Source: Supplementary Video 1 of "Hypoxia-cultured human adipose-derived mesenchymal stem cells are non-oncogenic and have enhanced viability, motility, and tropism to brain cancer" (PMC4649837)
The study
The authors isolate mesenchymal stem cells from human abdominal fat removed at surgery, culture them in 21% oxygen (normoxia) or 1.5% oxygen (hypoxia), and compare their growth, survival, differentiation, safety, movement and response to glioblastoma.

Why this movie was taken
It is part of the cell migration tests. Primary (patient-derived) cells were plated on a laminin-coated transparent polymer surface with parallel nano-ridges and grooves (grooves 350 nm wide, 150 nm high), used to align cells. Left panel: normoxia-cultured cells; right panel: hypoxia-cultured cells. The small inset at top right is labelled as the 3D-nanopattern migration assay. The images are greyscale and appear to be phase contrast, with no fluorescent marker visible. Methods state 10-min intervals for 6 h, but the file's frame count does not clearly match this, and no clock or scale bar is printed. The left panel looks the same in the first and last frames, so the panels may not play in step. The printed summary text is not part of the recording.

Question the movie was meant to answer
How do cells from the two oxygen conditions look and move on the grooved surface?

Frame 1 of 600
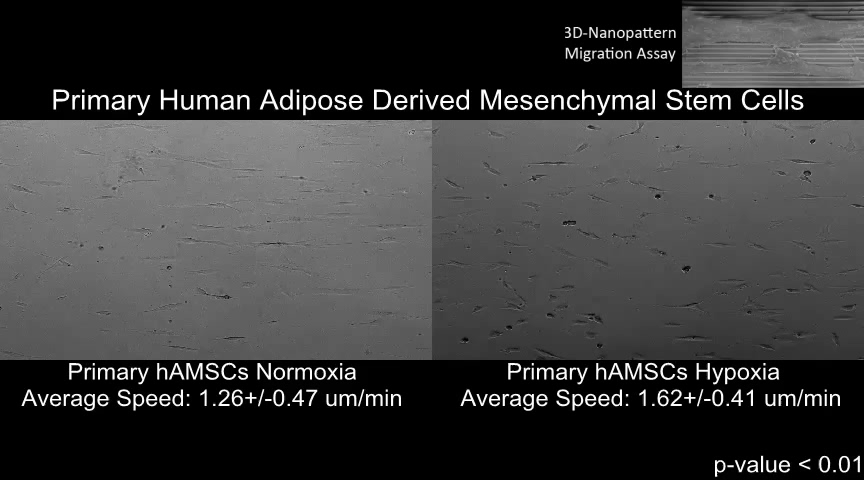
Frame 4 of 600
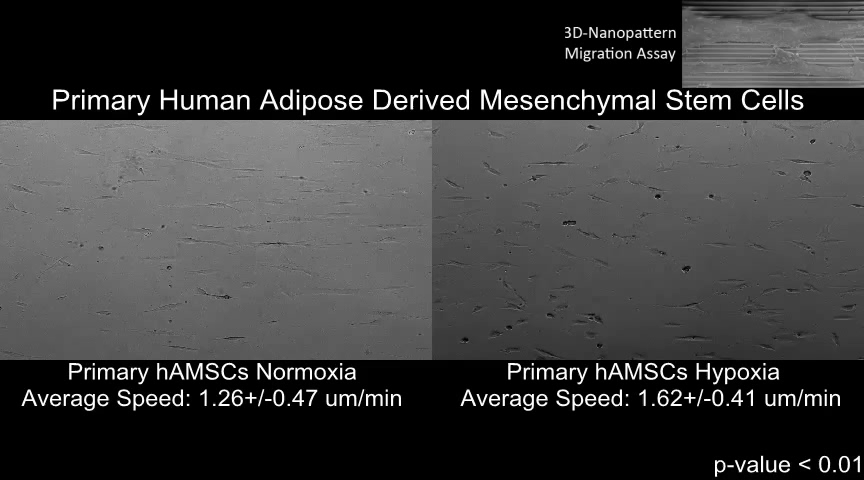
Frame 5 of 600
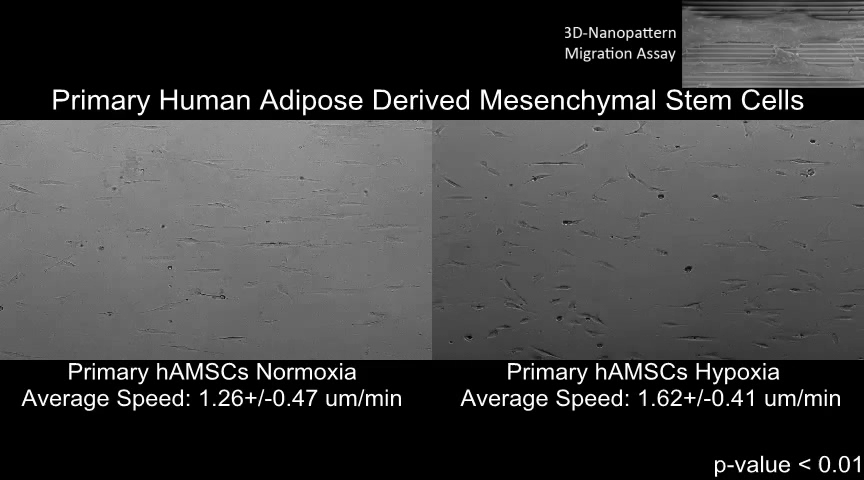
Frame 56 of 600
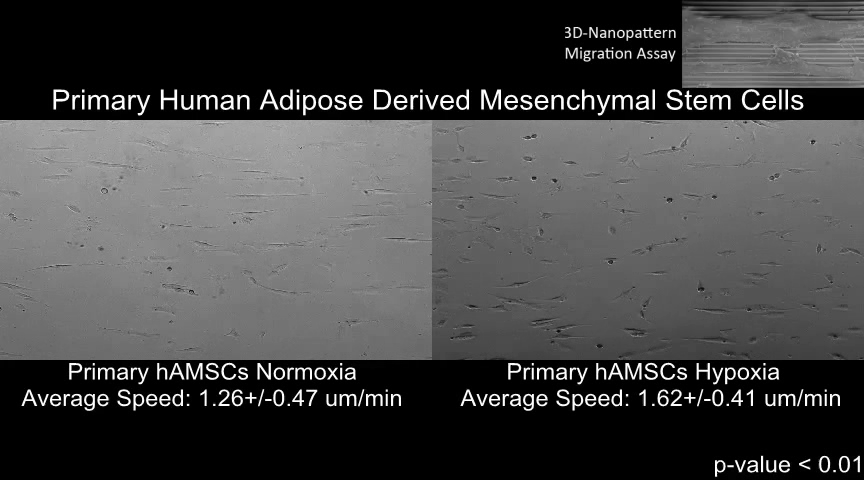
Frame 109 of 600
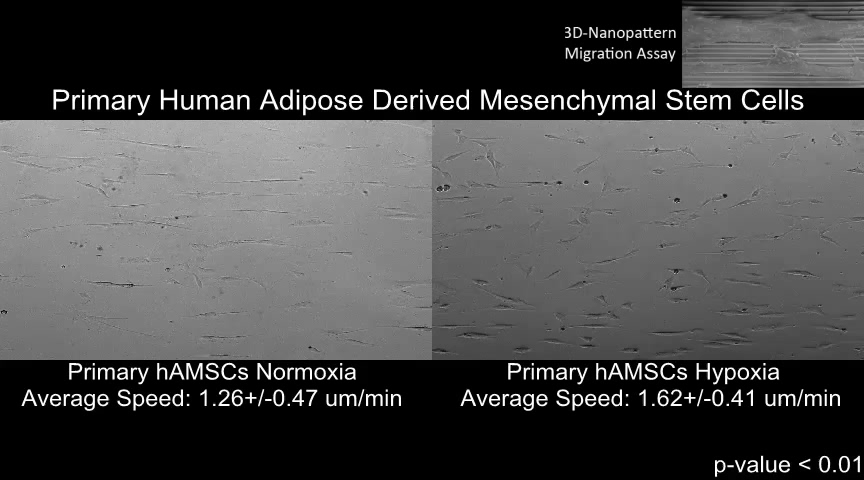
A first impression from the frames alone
Hypoxia cells start less aligned to the grooves and gain alignment during the recording. Seen: normoxia cells are already long and share one axis at frame 1, while hypoxia cells are shorter, more oblique or branched. By the end of the pass many hypoxia cells are longer and aligned. Established: contact guidance depends on focal adhesions and actin lining up with ridges. Inference: low-oxygen culture may delay spreading or weaken ridge sensing instead of abolishing it. Different plating times or cell density could produce the same picture.

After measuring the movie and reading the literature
Low-oxygen stem cells line up less tidily
Fat-derived stem cells grown in low oxygen lay less neatly along tiny grooves than cells grown in ordinary air, firmly in one of two recordings and less firmly in the other, but the claim that they start badly and then catch up holds in only one of the two.

Tests that went against, or could not be run, come first. The gain in alignment did not repeat: 1 of 2 hypoxia fields. The tests the interpretation needs (matched plating time, density, several donors, adhesion and actin imaging) cannot be run on these files. Single cells were not tracked.

Cells on fine parallel ridges usually stretch out along them. The first reader saw hypoxia-cultured adipose stem cells start oblique and then align. Each movie holds 36 distinct images, repeated and looped, fitting 6 h at 10 min. I scored the orientation of elongated objects, 1 meaning fully along the grooves.

In Video 1 (primary cells), hypoxia rose from 0.78 and 0.73 in the first two hours to 0.86 and 0.85 in the last two, and tilted objects fell from about 21% to 12%. The gain is +0.10 (0.02 to 0.19), and survives correction for the stretched display. Normoxia gained +0.03. Whether hypoxia gained more depends on the segmentation: the interval excludes zero at one of three thresholds. Lasting lengthening was not seen in median length, though the elongated fraction rose slightly.

In Video 2 (commercial cells), hypoxia was less aligned in every two-hour window, 0.83 against 0.95 overall, also after standardising for object length, but did not gain (-0.01). In Video 1 the deficit is about -0.09 early and -0.02 late. So 'lower throughout' holds in 1 of 2 movies, and 'lower, then catching up' fits the other.

I first thought crowding explained the gain, because stills show crossing cells sorting out. The test disagreed: uncrowded objects gained more. The gain sits mainly in the lower half of the field and remains unexplained; a shorter time since plating would suffice, and Methods do not give that time. Against delayed spreading, rounded bodies do not decline and object numbers stay flat.

The paper reports shorter, less elongated hypoxia cells (Fig 1g-j, Supplementary Fig 2) and lower persistence in commercial hypoxia cells (Supplementary Fig 9E), but unchanged persistence in primary cells (Fig 6e). I found no angle or time course. Alignment after plating is known in other cells, and shallow grooves guide loosely.

What is seen: looser alignment in hypoxia fields, firm in 1 of 2 movies. What is untested: that oxygen, adhesion or spreading causes it.

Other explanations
1. Hypoxia culture delays spreading or weakens ridge sensing early on (first reader; about 15%). For: Video 1 hypoxia gains, aspect-ratio fraction rises slightly, and the gap closes by the last 2 h. Against: 0 of 1 repeat in Video 2; median length flat; dark rounded bodies do not decline (4.5 in the first hour, 6-9 later); gain versus normoxia excludes zero at only 1 of 3 thresholds tested. No adhesion or actin data exist.
2. Video 1 hypoxia was imaged sooner after plating, or is otherwise an odd field (about 25%). For: gain sits in the lower half (+0.17, CI 0.03 to 0.32) and not clearly in the upper (+0.04, -0.05 to 0.12); Methods give no plating-to-imaging delay. Against: no late-attachment wave. Cannot be tested from the files.
3. Crowding that sorts itself out. I favoured this at first; my own test went against it: objects with 0-1 neighbours gained more (0.66 to 0.92, 59 and 82 object-frames) than those with 2 or more (0.77 to 0.84), and crowded objects are not less aligned in any panel. Rejected as the main cause.
4. Contrast, focus or segmentation drift (about 10%). For: all panels brighten and gain contrast; normoxia cells are faint, and Video 1 results shift with threshold. Against: Video 2 hypoxia drifts alike with no gain.
5. Alignment only follows length. Against, Video 2: difference survives length standardising (-0.10, CI -0.15 to -0.06). In Video 1 the standardised difference includes zero (-0.05, -0.14 to 0.055), so it is untested there.

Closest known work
Nearest: PMC4649837 (source, opened): same cells and surface, reports shorter, less elongated hypoxia cells and, for commercial cells, lower persistence. Left as new: the orientation angle itself, lower in hypoxia, firm in 1 of 2 movies.
PMC2995739 (find-passages opened): fibroblasts on nanogrooves; aligned adhesions at 30 min on continuous grooves, cells highly elongated by 24 h. Same: alignment after plating. Differs: no oxygen comparison.
PMC5133629 (find-passages opened): adipose stem cells imaged on aligned nanofibres, first 6 h at 10-min intervals. Differs: no hypoxia.
PMC10709656 (find-passages opened): shallower grooves guide fibroblasts more loosely (mean direction 21.6 deg at 330 nm vs 10.7 deg at 725 nm). No hypoxia passage returned.
PMC5394287 (find-passages opened): smaller adhesions weaken contact guidance, in carcinoma cells.
PMC3595264 (find-passages opened): same group, hAMSC tropism; no nanopattern or hypoxia passage returned.
Nine searches returned no test of oxygen against groove alignment in MSCs; they match open titles and abstracts only.

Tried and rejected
Whole-field structure-tensor order: rises in both Video 1 panels along with contrast and ends slightly higher in hypoxia (0.59 vs 0.55), against my reading; dominated by bright, contrasty cells, so not relied on, but reported. Looser first segmentation: hypoxia 0.70 to 0.83 then 0.64 in the final state, noisy.
Local crowding as the cause of the gain: suggested by stills, tested and rejected.
Rotation of the groove axis: order about each panel's own director gives the same trend (0.78 to 0.86).
Stretched display: corrected, trend kept.
Frame-to-frame correlation as a speed proxy: dominated by contrast, dropped.
Not done: tracking single cells, so rotation of resident cells versus turnover is not separated. The same cells recur over frames, so object-frame counts are not independent cells.

